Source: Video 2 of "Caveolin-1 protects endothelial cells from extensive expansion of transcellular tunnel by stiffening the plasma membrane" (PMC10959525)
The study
The authors use human umbilical vein endothelial cells (HUVECs) treated with ExoC3, a bacterial exotoxin that inactivates the small GTPase RhoA. Earlier work showed that such toxins induce transendothelial cell macroapertures (TEMs), tunnels passing right through the cell. The authors deplete components of caveolae (small plasma membrane pits) by siRNA and ask whether this affects TEMs and the mechanics of the membrane.

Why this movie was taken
It is the caveolin-1 siRNA condition, one of three matching movies (the others are control siRNA and cavin-1 siRNA). The cell was treated with ExoC3 at 100 µg/ml for 24 h. It expresses LifeAct-GFP, which labels F-actin (shown in greyscale); the authors use the LifeAct signal around TEMs to outline them. Single panel, live spinning disk confocal imaging, one frame every 23 s, for about 60 min by the printed clock (min:s). Scale bar 10 µm.

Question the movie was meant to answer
In a caveolin-1-depleted, toxin-treated cell, how do TEMs behave over time, in number, size, position and duration?

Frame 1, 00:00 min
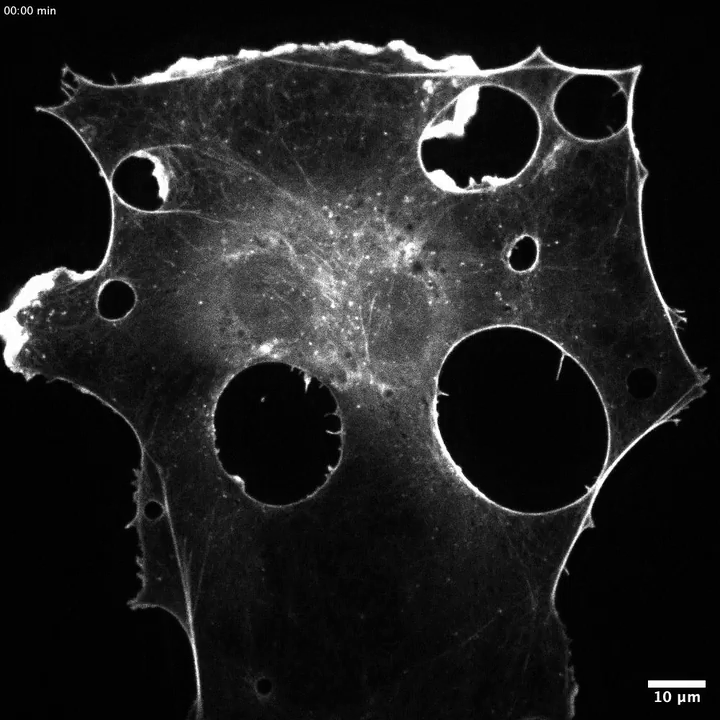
This is one endothelial cell whose contractile machinery has been disabled. Normally RhoA, through ROCK and myosin II, maintains stress fibres that keep the cell thick. With RhoA inactivated by ExoC3, the cell is known to spread and thin until its upper and lower membranes meet and fuse, opening a TEM. Membrane tension widens the tunnel; line tension and an actin-rich rim resist, and actin-driven protrusions can later close it. Caveolae, which need caveolin-1, can buffer tension and affect membrane mechanics, so their depletion tests how they restrain tunnels.

After 24 h of toxin the cell is already heavily perforated, with about ten round openings from roughly 3 to 30 µm across, mostly in the thin periphery around the thicker centre. LifeAct shows few thick central stress fibres, as expected with RhoA off, yet F-actin still lines the concave free edges and most large rims. Openings probably differ in age: dense F-actin sheets enter two near the upper edge, suggesting closure, whereas a small one near the right margin has almost no rim and may be new. Similar F-actin-rich ruffles on the outer edge show that protrusive assembly persists. Two dim central ovals suggest two nuclei, possibly from failed cytokinesis.

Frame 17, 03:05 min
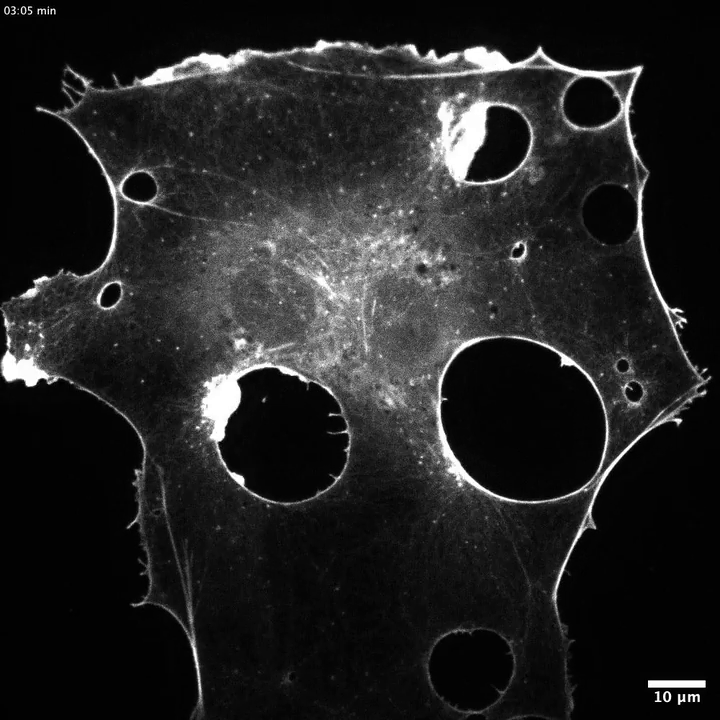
The cell is opening and closing tunnels at the same time, and opening is much faster. A TEM about 14 µm wide appears in the thin lower lamella within one 23 s interval, between 01:56 and 02:19, then barely widens. Another, about 10 µm wide, opens near the right margin by 03:05. This burst and stall fits tension driving dewetting until falling tension, or a stiffening rim, stops it. The newest tunnel has almost no LifeAct rim, whereas the lower one already has a faint edge with short spikes, so F-actin apparently assembles after opening. The suspected young hole at the right margin supports this: it gained a rim within 23 s and then shrank.

Closure takes minutes. The actin-rich sheet in the large upper TEM advances from one side, narrowing the opening from about 20 to 13 µm, and several small tunnels shrink more evenly. The largest also draws in without a sheet, losing nearly a fifth of its area. Its lower-left neighbour barely changes, although it starts building a dense F-actin patch on its rim. Whether caveolin-1 loss alters these rates needs the control movie.

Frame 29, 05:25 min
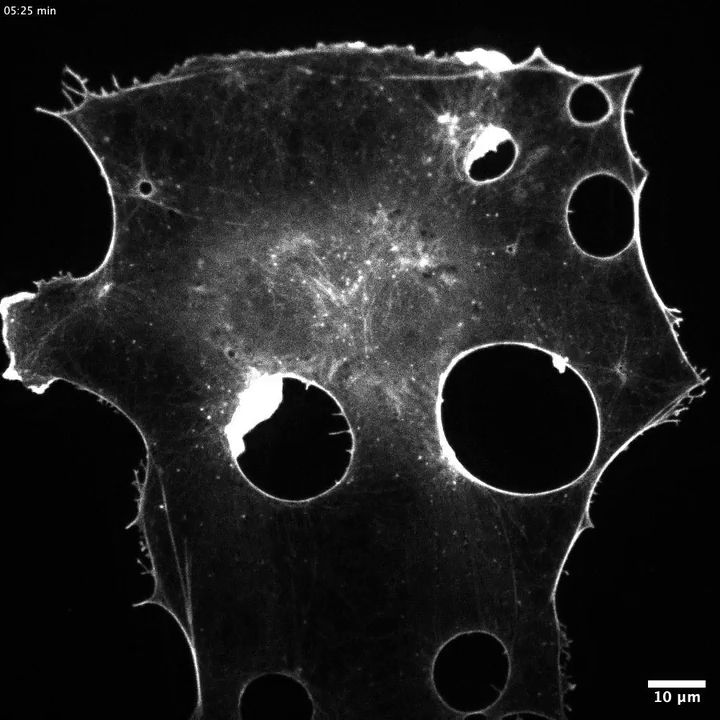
The cell keeps opening tunnels in bursts while sealing its small ones. Another TEM, about 13 µm wide, opens in the lowest lamella between 04:38 and 05:01 and has a faint LifeAct rim by 05:25. The right-margin TEM had been caught while still opening: it widens to about 12 by 15 µm, mostly within the next 23 s, then gains a continuous rim with short spikes and stalls. This strengthens the view that F-actin lines the edge after opening, though it does not prove that the rim stops widening.

Closure takes two forms. Several small tunnels shrink evenly to points or vanish, some leaving star-like F-actin where they close. Line tension may favour this, since its inward pull is stronger at small radius, although earlier work found the rim cable non-contractile and attributed closure to lamellipodium-like extensions (PMC5490010). In the large upper TEM, the dense sheet advances from one side, leaving about 8 µm open, while the patch in the lower-left TEM becomes a similar sheet, probably from branched, Rac/Arp2/3-driven assembly that does not need RhoA. The largest TEM keeps contracting without a sheet, losing about another sixth of its area.

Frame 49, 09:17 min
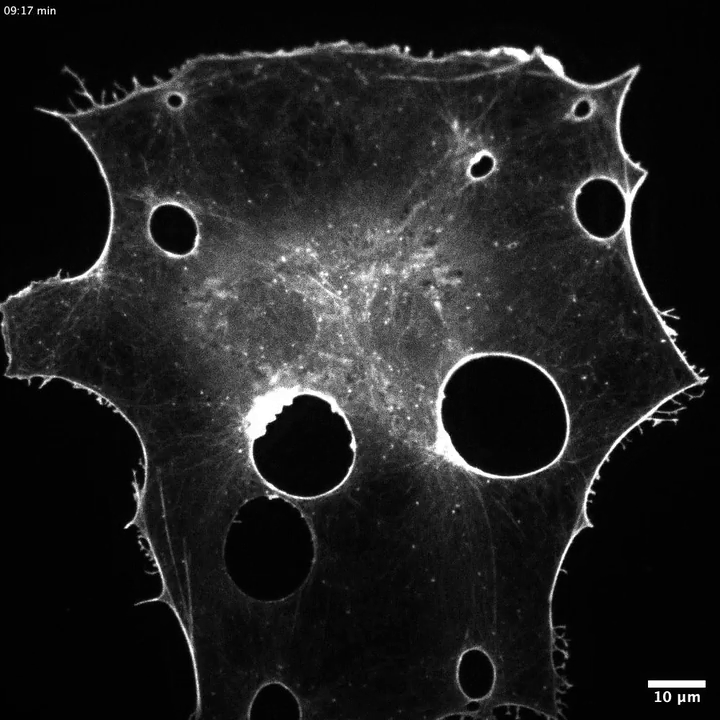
The cell reopens about as fast as it seals, so perforation is a turnover of short-lived tunnels. Three new TEMs nucleate in thin lamella: one near the upper-left edge by 05:48, one beside the nearly sealed left tunnel by 06:34, and one below the lower-left TEM by 08:30. The last grows from about 8 µm to 15 by 18 µm within 46 s and still has only a faint LifeAct rim, whereas the first, rimmed within 23 s, has already shrunk from about 6.5 to 3 µm. This again fits fast tension-driven opening followed by F-actin assembly and slow closure.

Most older TEMs contract, including the largest (about 27 to 22 µm) and the lower one (13 to roughly 6 by 9 µm), with no broad sheet; line tension and rim assembly probably contribute. In the lower-left TEM the sheet becomes smaller and scalloped while the adjacent rim moves inward, so closure there is not simply steady sheet advance, as my earlier notes implied.

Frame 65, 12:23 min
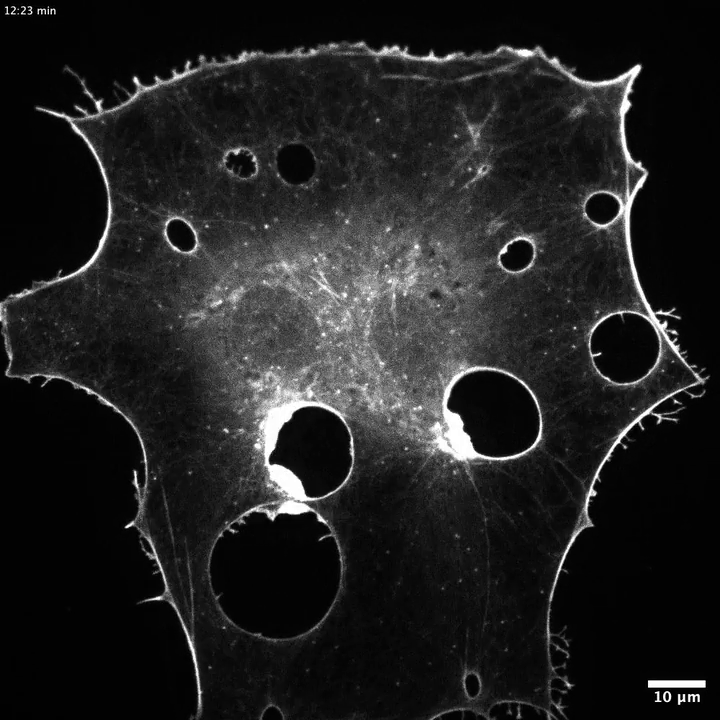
The cell still balances new tunnels against closing ones, but one TEM shows that widening need not stall abruptly. The youngest lower-left tunnel grows from about 15 to 20 µm wide by 10:03, then creeps to 23 µm by 12:23, so "burst and stall" is better read as gradual slowing. Its rim stays faint except beside the neighbouring TEM, where a dense F-actin sheet builds while the tunnel still grows; local actin assembly does not stop widening at once.

Four new TEMs open. The first, near the upper left, gains inward F-actin spikes within 23 s and stays about 5 µm, whereas the latest, next to it, still has almost no rim. Meanwhile the upper sheet-filled tunnel nearly seals, leaving radiating F-actin, and two small TEMs disappear.

The largest older TEM contracts from 22 to 17 µm while its sheet swells and reshapes. In its lower-left neighbour, F-actin redistributes along the rim, suggesting that protrusive assembly, probably Arp2/3-dependent, repeatedly restarts locally while the rest of the rim draws inward.

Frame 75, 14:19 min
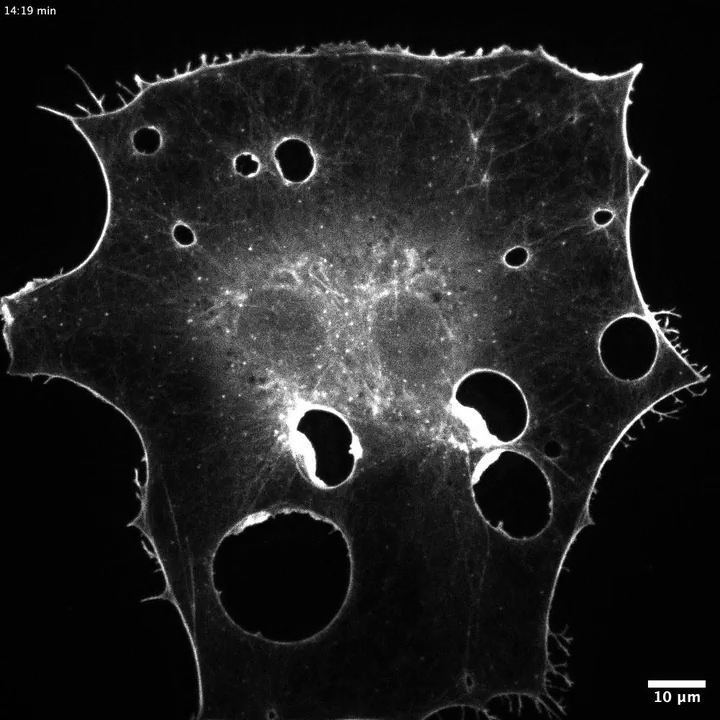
The cell keeps opening tunnels abruptly while its older ones contract. A new TEM opens beside the largest older one between 13:09 and 13:32, appearing already about 13 by 15 µm and then barely widening. By 14:19 a dense F-actin sheet lines only the side facing its older neighbour. The young lower-left tunnel did the same, so the narrow bridge between two TEMs may favour actin assembly, perhaps by sharing regulators or preexisting filaments. That lower-left tunnel has plateaued near 24 µm.

A roughly 5 µm TEM near the upper-left edge is dim and unrimmed at 13:32 but rimmed by 14:19, again placing F-actin after opening. Its 7 µm neighbour, rimless at 12:23, gains a rim within 23 s and then a broad sheet, which largely withdraws without closing it. So a sheet does not commit a TEM to closure, as I first suggested.

The largest older TEM contracts from 17 to 13 µm, and its lower-left counterpart narrows between a broad sheet and a new patch opposite. Small tunnels shrink more evenly.

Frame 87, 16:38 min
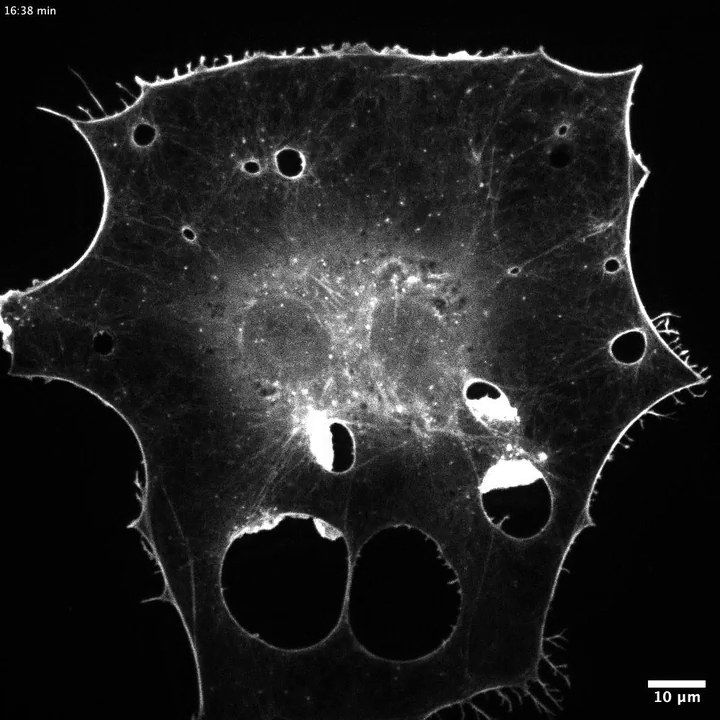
The cell opens one of its largest new tunnels while most older ones seal. In the thin lower lamella, a TEM appears between 15:28 and 15:52, still dim and already about 13 by 16 µm, reaches 18 by 21 µm 23 s later, then slows to 19 by 24 µm. It acquires a faint LifeAct rim with short spikes only after the fastest widening. Its left neighbour narrows from roughly 25 to 22 µm while the bridge between them thins to about 1 µm, suggesting mechanical coupling through shared membrane. This bridge has no dense F-actin sheet yet, weakening my idea that narrow bridges generally favour one; a patch instead grows on the older rim above it.

The older right-central TEM is now mostly filled by its sheet, leaving about 6 by 3.5 µm open, and its lower neighbour fills from one side. The right-margin TEM instead contracts from 10 to 6 µm without a sheet, so line tension may contribute more there. Small tunnels still open and close.

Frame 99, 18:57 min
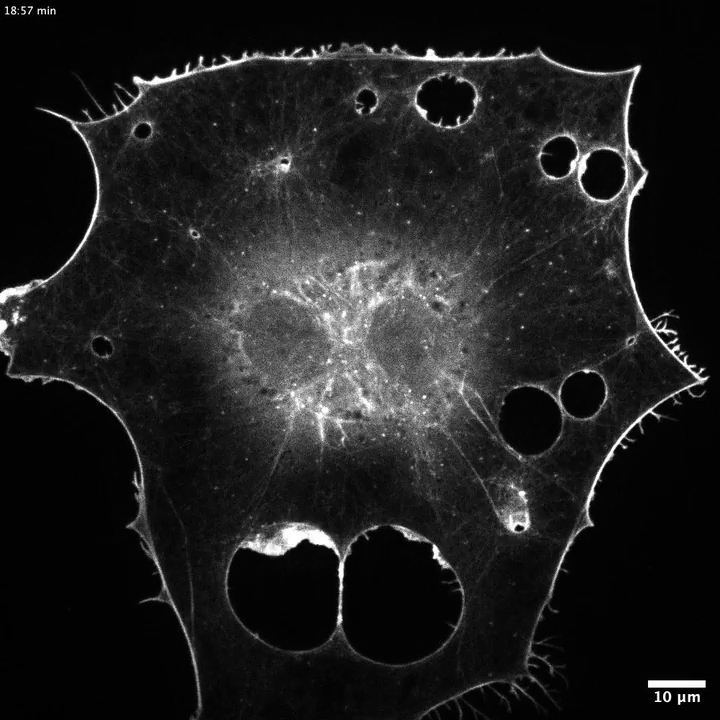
The cell completes several slow closures while thin lamella elsewhere keeps opening. Both TEMs beside the perinuclear region fill from one side and seal, the right by 17:24 and the left by 17:48. Their dense F-actin then disperses within about 23–47 s, but the former rims persist as curved or paired cables, so sheet actin turns over faster than rim actin. Below them, another TEM fills to about 1.5 µm. The right-margin TEM contracts from 6 to 1 µm without a sheet.

Six TEMs enlarge or open, four along the upper and upper-right periphery. The dim patch at upper right is a clear tunnel by 17:01; its neighbour opens by 17:48, and F-actin builds at their bridge. At the top, a small TEM is dim and rimless at 17:01 but rimmed, with a protrusion into it, 23 s later; a 10 µm one appears beside it by 18:34 already fringed with inward spikes. Two more open at right, the second beside the sealed TEM's cables.

In the large lower pair, the right TEM widens from 19 to 21 µm as the left narrows and their bridge gains F-actin without a sheet, which again suggests mechanical coupling.

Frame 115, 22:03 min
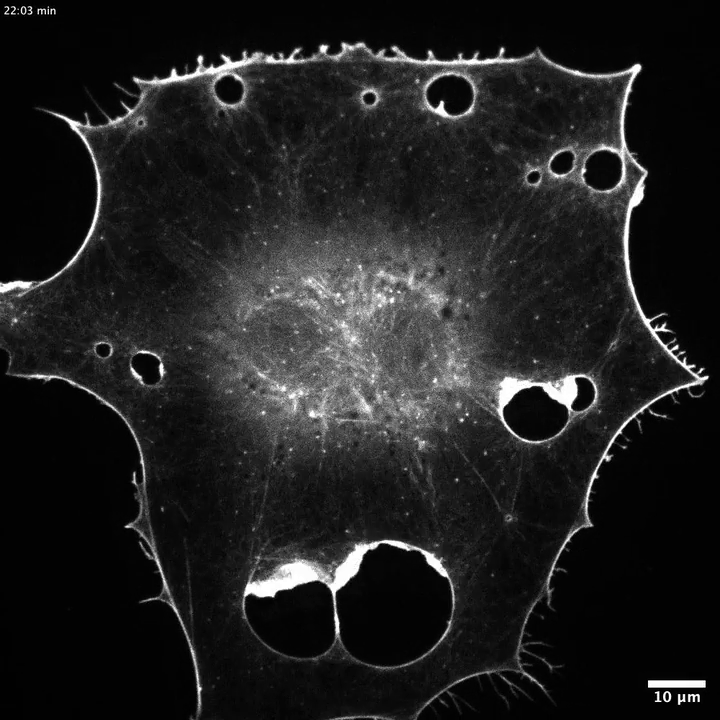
The cell mostly contracts its tunnels now, and its large ones are filling from the side facing the cell body. In the lower pair, F-actin sheets push the inner rims outward while the peripheral rims hardly move. The left TEM narrows from about 20 to 16 µm wide, and the right, which had been widening, shortens from 24 to 21 µm as sheets build on its upper rim. In the right-hand pair, a patch appears on the nucleus-facing rim at 19:44. Sheets then spread beside the bridge, reaching the smaller TEM by 22:03. So bridges do sometimes host sheets; proximity to the thicker cytoplasm, with its supply of actin and regulators, may also bias where they start.

Four smaller TEMs open: two are visible by 19:21, one by 20:07 and one at 20:53. The upper-left one is rimmed within 23 s. The 20:07 one, at upper right, is already flanked by dense F-actin and fills within about a minute. Peripheral rimmed TEMs meanwhile shrink without broad sheets, the top one from about 10 to 8 µm.

Below the right pair, dense F-actin disperses by 19:21 before closure is complete. A small dark hole persists or reopens there, regains a rim and dwindles to a point, so sheet loss does not prove sealing.

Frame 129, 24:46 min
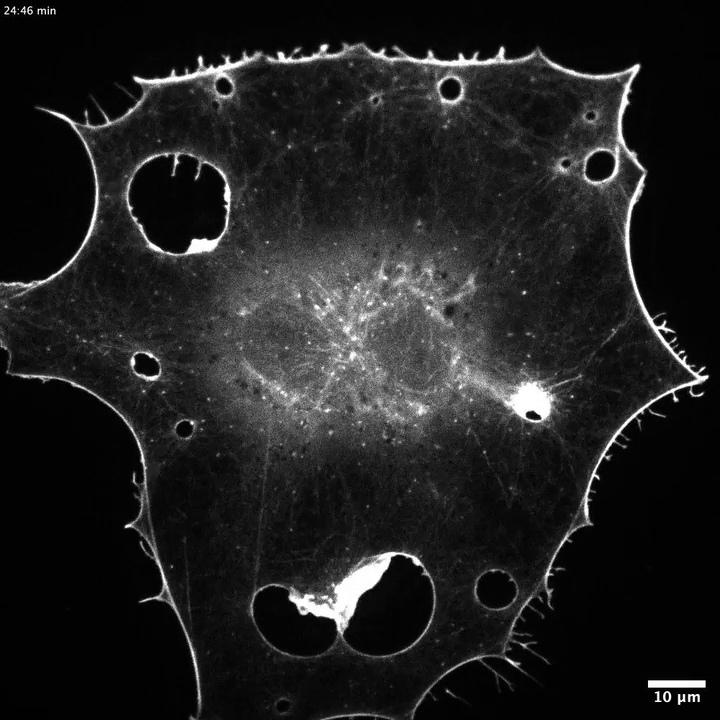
The cell opens another large tunnel abruptly, so the shift toward contraction in my last note was only a lull. A TEM in the upper-left lamella is already about 14 µm wide and rimless by 22:26, reaches roughly 17 µm by 22:49 with inward F-actin spikes, then stalls. Its dense patch starts on the nucleus-facing rim, supporting that bias. Its long spikes are mainly opposite, so they are probably assembled differently from the sheet. A lower-right TEM, dim at 23:36, also gains its rim after opening, and four smaller TEMs appear.

The right-hand pair nearly seals: sheets fill the smaller TEM by 23:13 and leave about 3 µm of the larger, with F-actin fibres radiating outward. In the lower pair, sheets withdraw from the flanking rims while growing along the bridge, and the right TEM narrows from about 21 to 16 µm. Possibly the new opening relaxed membrane tension, easing closure elsewhere, though several tunnels were already shrinking and earlier work inferred that such relief is fairly local (PMC5490010). Peripheral TEMs keep shrinking without broad sheets.

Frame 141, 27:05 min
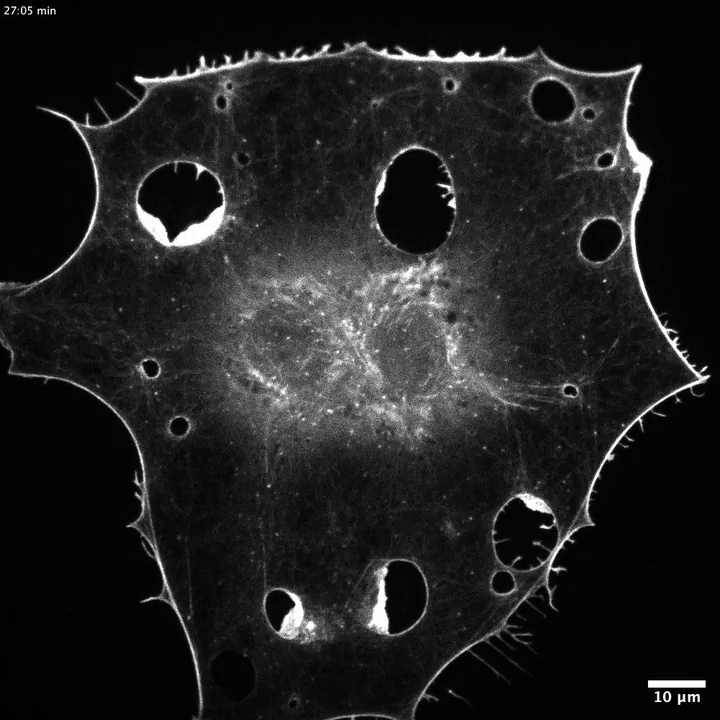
The cell opens large tunnels in quick succession while F-actin sheets rebuild lamella in older ones. A TEM opens beside the lower-right margin by 25:09, rimless and with a small satellite. It has a rim and inward spikes 23 s later, then stalls near 11 by 13 µm, while dense F-actin fills the satellite by 26:42. Another, absent at 25:55, is partly rimmed above the nuclei at 26:18, with spikes along one flank, and widens to about 13 by 18 µm by 26:42, so thinning reaches close to the perinuclear region. Four smaller TEMs also open, the newest still rimless at lower left. Any tension relief from one opening is therefore brief or local.

In the lower pair, sheets advance away from each other, broadening the bridge from about 1 to 11 µm. Dense F-actin stays at the leading edges and disperses to puncta behind, probably lamellipodium-like turnover. The right-hand TEM seals by 25:09, leaving cables after its sheet disperses.

The new upper-central TEM's first patches form on its two flanks, so the nucleus-facing bias I proposed is not general.

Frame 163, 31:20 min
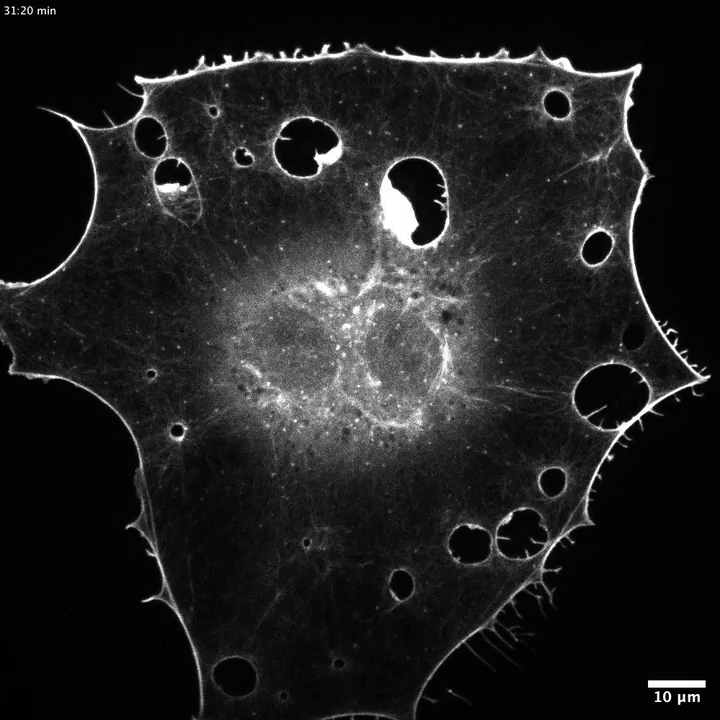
The cell rebuilds lamella across old tunnels while thin regions keep rupturing. In the upper-left TEM, a sheet advances outward from the nucleus-facing rim, shrinking the opening from about 15 to 6 µm. Dense F-actin stays at its front, leaving a sparse mesh and the old rim as a looped cable; this supports lamellipodium-like assembly with slower rim turnover. In the upper-central TEM, the sheet that expands begins by 29:47 on the lower-left rim, near the perinuclear region, so the bias I dismissed may still operate.

Six sizeable TEMs open. One between these two is dim and rimless at 29:01, but has a rim and a patch by 29:47. Another, beside a just-sealed one and probably in lamella that remains thin, is about 12 µm wide and rimless at 29:24; it gains a rim within 23 s, stalls near 13 µm and grows spikes. A rimless one follows nearby.

In the lower pair, the left TEM seals by 29:01; the right loses its sheet and lingers near 4 by 5.5 µm, suggesting the sheet had driven its closure.

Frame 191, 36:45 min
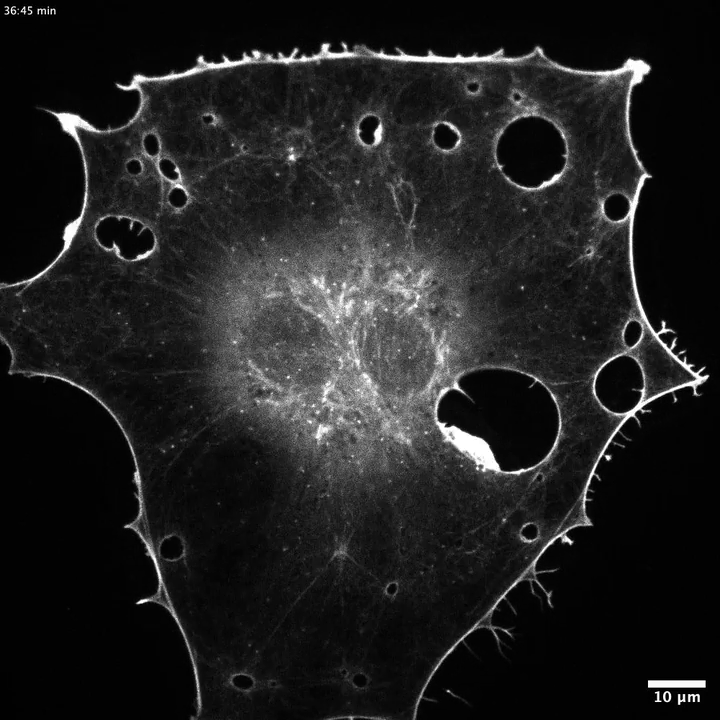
The cell opens one of its largest new tunnels right beside the right nucleus. At 33:17 the site already carries only about half the LifeAct of its surroundings, so a thin lamella or weak cortex probably precedes rupture. The TEM is absent at 33:40 but dim, rimless and about 15 by 16 µm at 34:03. It has a LifeAct rim by 34:26 and short spikes by 34:49, when it stalls near 18 by 22 µm; thick perinuclear cytoplasm probably limits spread on that side. A small patch present by then becomes a sheet, but below the nucleus-facing rim, so any nuclear bias is loose at best.

Sheets meanwhile seal both older upper-central TEMs. Their dense F-actin disperses by 36:45, leaving a looped rim cable in one and puncta with radiating fibres in the other. In the lower-right pair, a sheet is already forming at 32:53, so relief from the perinuclear opening did not start it; the left TEM seals, the right keeps a 3 µm hole.

Other TEMs open at left and upper right. The lingering lower tunnel shrinks to about 2 µm without a visible sheet, weakening my inference that it needed one.

